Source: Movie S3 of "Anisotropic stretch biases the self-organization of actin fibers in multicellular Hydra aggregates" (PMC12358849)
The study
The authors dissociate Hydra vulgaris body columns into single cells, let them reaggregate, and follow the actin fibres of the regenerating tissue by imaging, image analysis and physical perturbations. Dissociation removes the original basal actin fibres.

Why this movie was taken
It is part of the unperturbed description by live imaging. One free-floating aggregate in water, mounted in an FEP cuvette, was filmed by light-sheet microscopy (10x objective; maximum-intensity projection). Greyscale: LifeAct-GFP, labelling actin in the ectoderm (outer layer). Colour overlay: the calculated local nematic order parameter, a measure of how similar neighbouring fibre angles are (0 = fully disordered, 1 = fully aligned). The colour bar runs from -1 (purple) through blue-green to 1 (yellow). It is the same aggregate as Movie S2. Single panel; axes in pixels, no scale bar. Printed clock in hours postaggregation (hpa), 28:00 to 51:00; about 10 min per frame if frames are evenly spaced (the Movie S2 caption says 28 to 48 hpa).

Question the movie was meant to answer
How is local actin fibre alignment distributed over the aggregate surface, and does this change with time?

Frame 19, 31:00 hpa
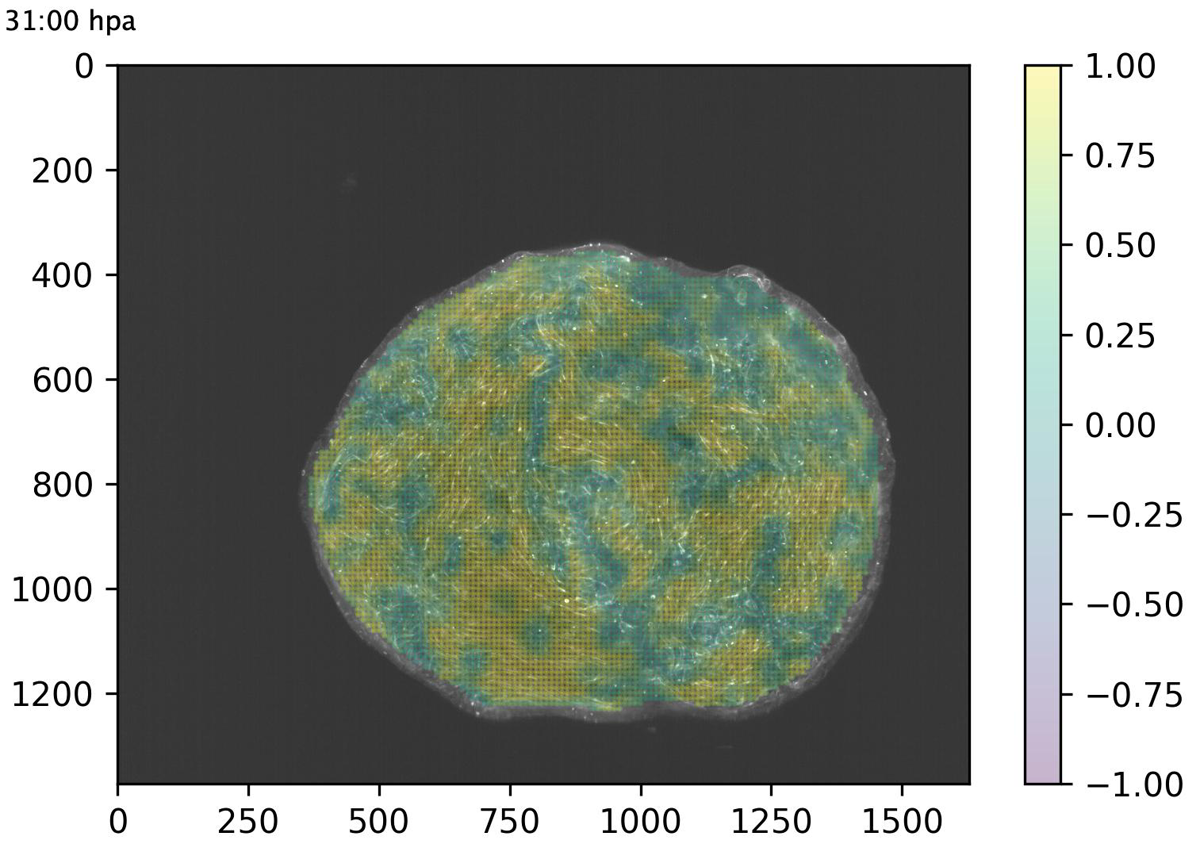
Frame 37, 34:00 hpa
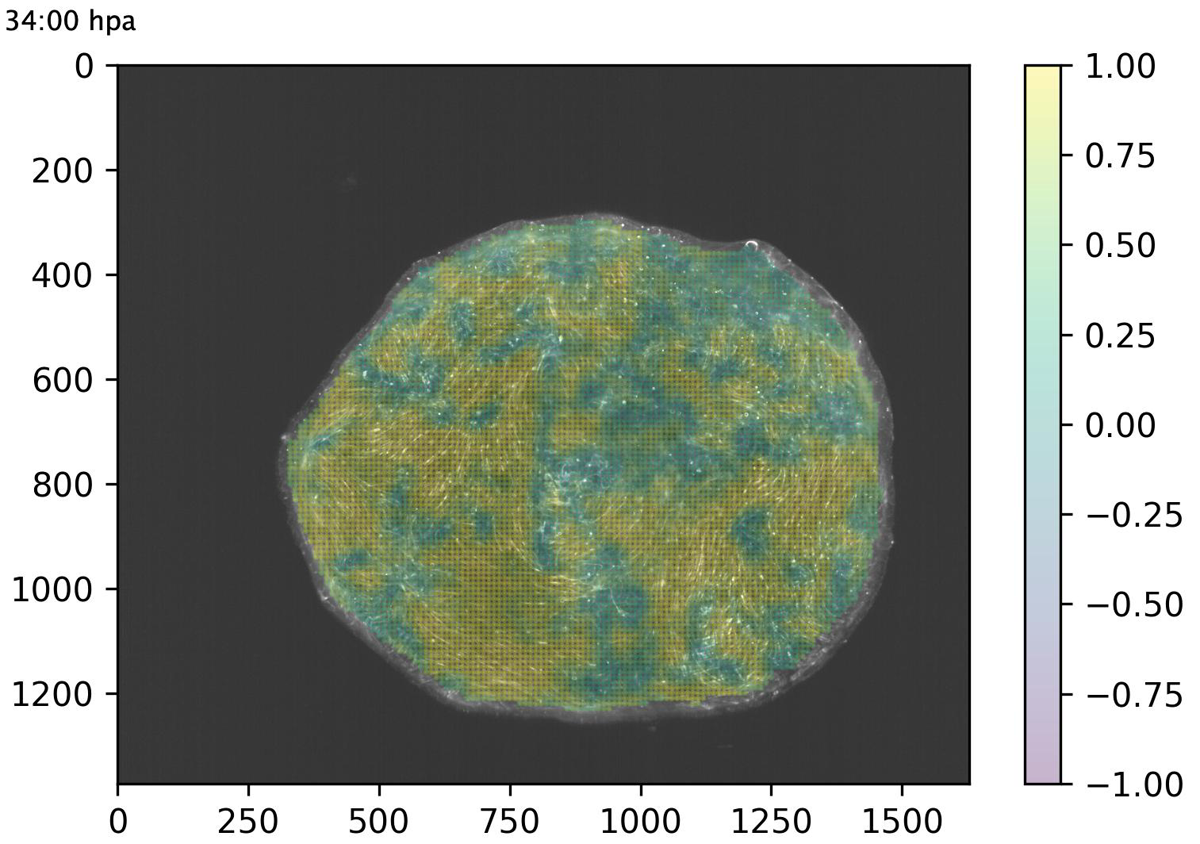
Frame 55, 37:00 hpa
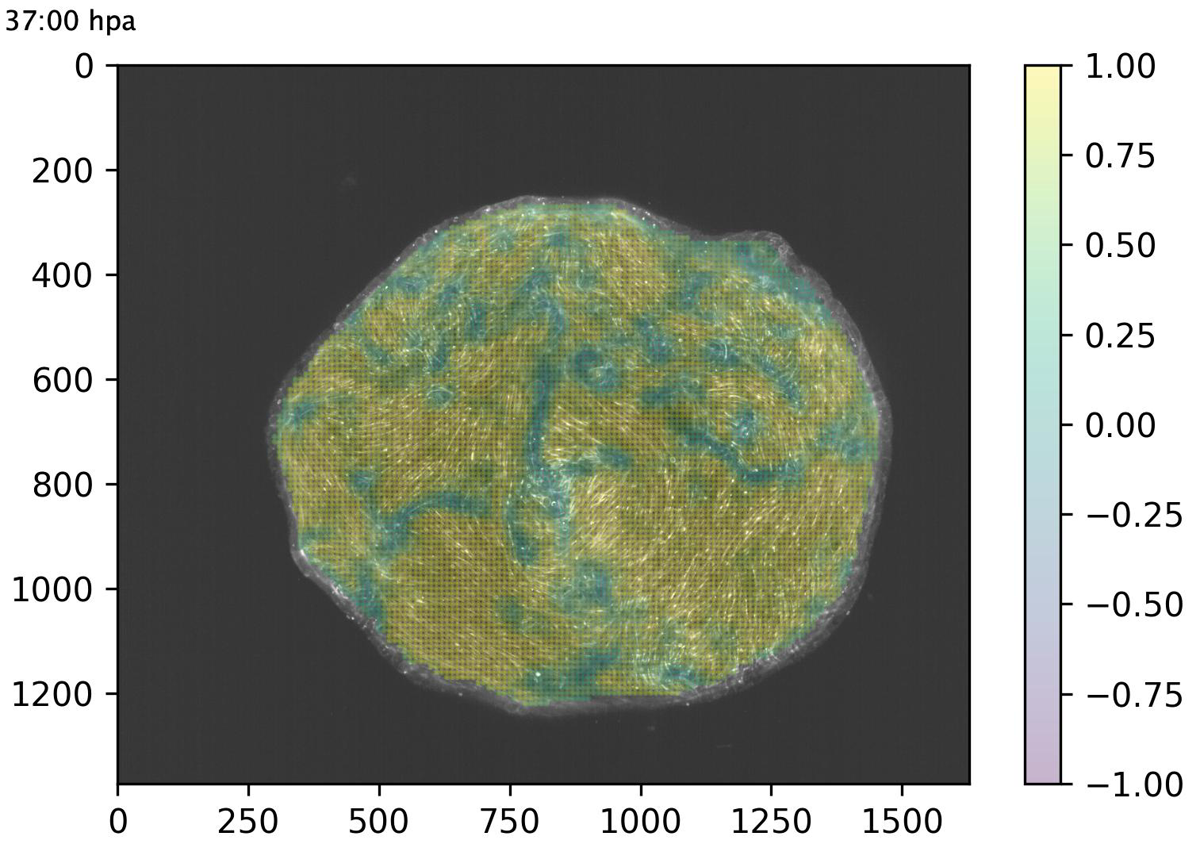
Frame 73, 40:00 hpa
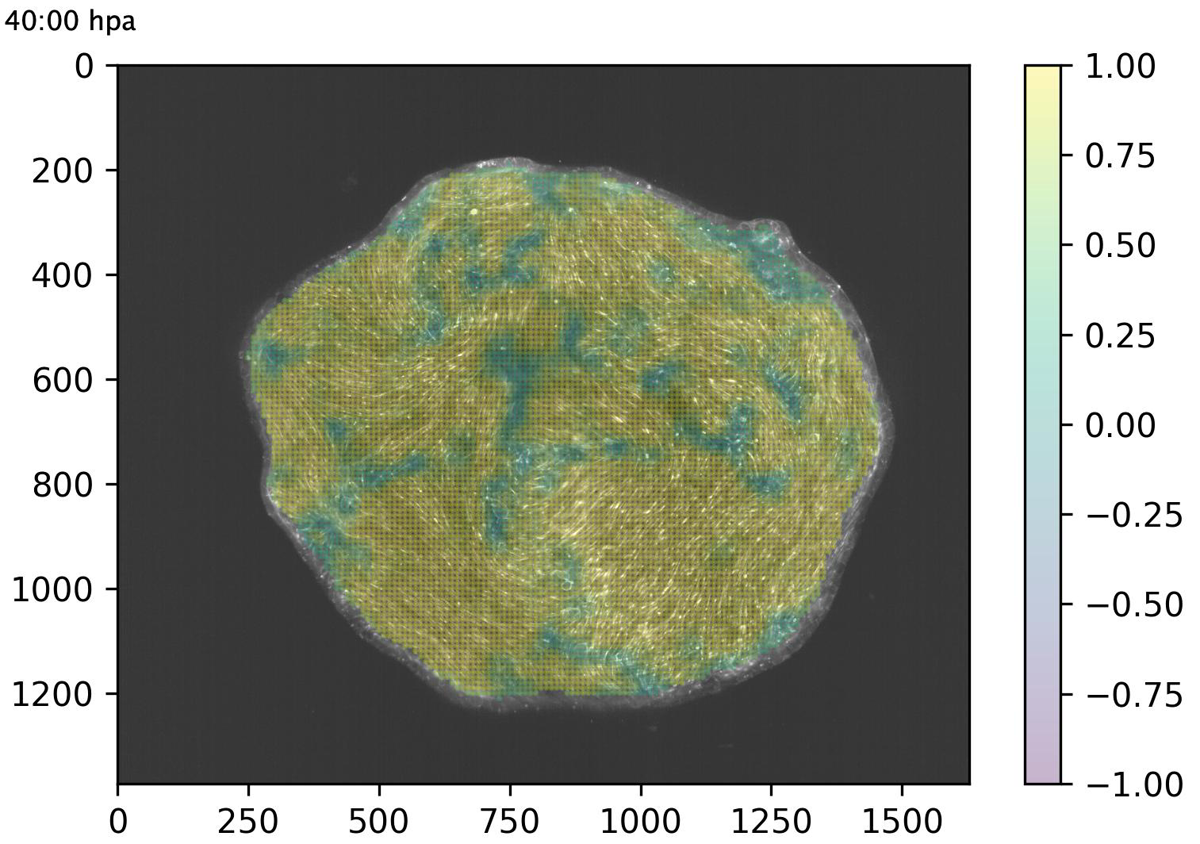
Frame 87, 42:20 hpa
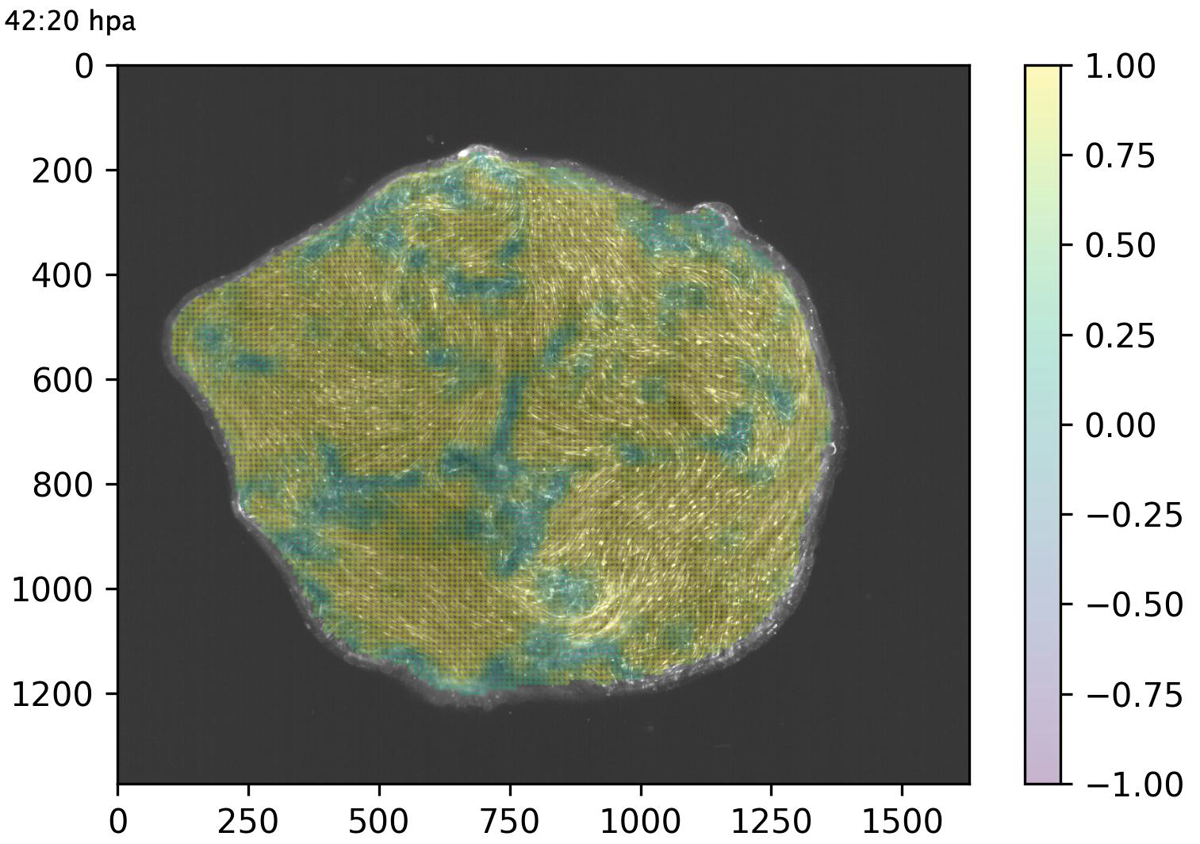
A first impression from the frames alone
A straight boundary survives about 15 hours beside well-aligned domains, then breaks up into a bend. Seen: a narrow, nearly straight low-order line is clear by 30:30 and sharp at 31:00. It stays recognisable while islands around it vanish, tilts slightly, is sharp again at 44:20 and 45:00, and breaks up from its upper end after about 46:10. Fibres on the narrower side run steeply alongside the seam early on, while fibres from the other side meet them at a large angle. Known: a two-dimensional nematic with one elastic cost would normally spread such a mismatch into a smooth bend, so a thin wall needs something to hold it. Inference: the two sides may meet close to 90 degrees, where neither turning direction is favoured. Alternatively the seam marks weak mechanical coupling, such as a late-fusing cell group, a fold or a clonal boundary. The eventual breakup suggests either a slow build-up past a threshold or new coupling across the line.

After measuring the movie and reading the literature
Long-lived seam between crossed fibre domains in Hydra
In one regrowing ball of Hydra cells, two patches of actin fibres meet steeply along a band about two cells wide that stays recognisable for many hours and then dissolves, an example of the 'line defects' the source paper already describes.

What is not shown comes first. No test here reveals what holds the seam, whether it stays on the same cells, or whether stretch removes it. Cell tracking failed its own check, the nearest landmark gave 42-106 px, and no depth or junction images exist for this movie. The seam is also not as thin as it looks: after removing jitter, fibres turn over 26-32 px in 3 of 3 time groups, like a synthetic turn of about 40 px or 50 µm, roughly two cells, and unlike an abrupt edge (11 px). So the first reader's refutation test, a gradual turn in a smaller window, is partly met. A dip in pixel-scale coherence at the centre speaks for some real disorder there. The overlay cannot decide, because its neighbourhood is itself 50 µm.

What is seen: in the raw actin channel, fibres on the narrow side run along the line and fibres on the broad side meet it steeply. The jump is 60 degrees or more in 56 of 58 odd frames up to 47 hpa, but random tracks manage this in a median of 80% of frames, so that count proves little. The order-weighted score is better evidence: 0 of 24 random tracks reaches the seam's mean, although the best is nearly tied. Frame by frame it beats the 95th percentile in 6 of 7, failing at frame 73. The top part loses its mismatch early. The rest collapses between 47 and 48 hpa, as a bundle at the top fans down and the long rise in projected area ends. That is one event, and the timing proves no cause.

An imaging seam was a fair suspect, as the line sits at the frame centre for half the movie beside a weak brightness step; its later tilt and drift argue against this. Repetition is partial: the junction that the authors mark in Movie S4 scores above most random tracks until frame 140 (2 of 24 as high), but its loss was not measurable. Movies S5 and S10 were not testable at the magnification viewed.

The source paper already has the finding. It describes domains separated by disordered stripes called line defects, shows this line in Fig. 2B at 38 hpa, and suggests that smectic-like fibres keep such lines from resolving until stretch helps. That suggestion answers the reader's question, as a hypothesis. What remains new is only a set of numbers for one seam in one aggregate, so interest is low.

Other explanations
1. Ordinary short nematic bend that is simply slow to relax. FOR: width matches a 40 px turn. AGAINST: pixel-scale coherence dips at the centre (about 0.55 to 0.46), whereas a synthetic 40 px bend shows no dip. About 30%; not excluded.
2. Weak coupling (late-fusing group, clonal or matrix difference) or a fold. FOR: dark thinly labelled patch on one side in frames 93-109. AGAINST: no gap or bright fold line seen along the seam; no depth data. About 20% as the holding factor.
3. Row or pair of half-integer defects. Not separable at this resolution; about 20%, overlapping with the above.
4. Imaging seam. FOR: near the frame centre (x about 598 of 1200) until about frame 70, with a weak left-right brightness step. AGAINST: later tilt of about 30 deg, leftward move, different fibres on each side. About 5%.
5. Order-parameter window artefact. The 50 µm neighbourhood is as wide as the turn, so the overlay line width is not informative; the mismatch itself is in raw fibres. About 3% as sole cause.

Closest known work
Nearest: PMC12358849 (source; opened), same aggregate and same line, named a line defect with the smectic hypothesis. Left as new: only per-seam numbers (turn width about 50 µm, angle, lifetime, early loss at the top). PMC11740953 (opened at search passages): order-parameter maps of regenerating Hydra with disordered regions and point defects; no persistent line in the passages read. PMC8872179 (opened at passages): disordered closure region that resolves to an aster defect. PMC10019763 (opened at passages): +1/2 defects held stationary by cell-made matrix in myoblast sheets; arrested points, not lines.

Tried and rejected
My first reading, a wall one to a few cells wide with an abrupt jump: narrowed after the calibrated width test matched a 40 px (50 µm) turn. Jump angle as evidence for persistence: rejected, random tracks score 80%. Block matching to test for a fixed set of cells: forward-backward errors mostly 20-150 px, discarded. Hole-to-seam distance: 42-106 px, so not shown fixed to tissue. Free wall search in Movie S4: 64-89 deg in every frame, not discriminating; replaced by a tracked test with a null, only partly positive. Fixed-stitch test: weak step at x=580-600.

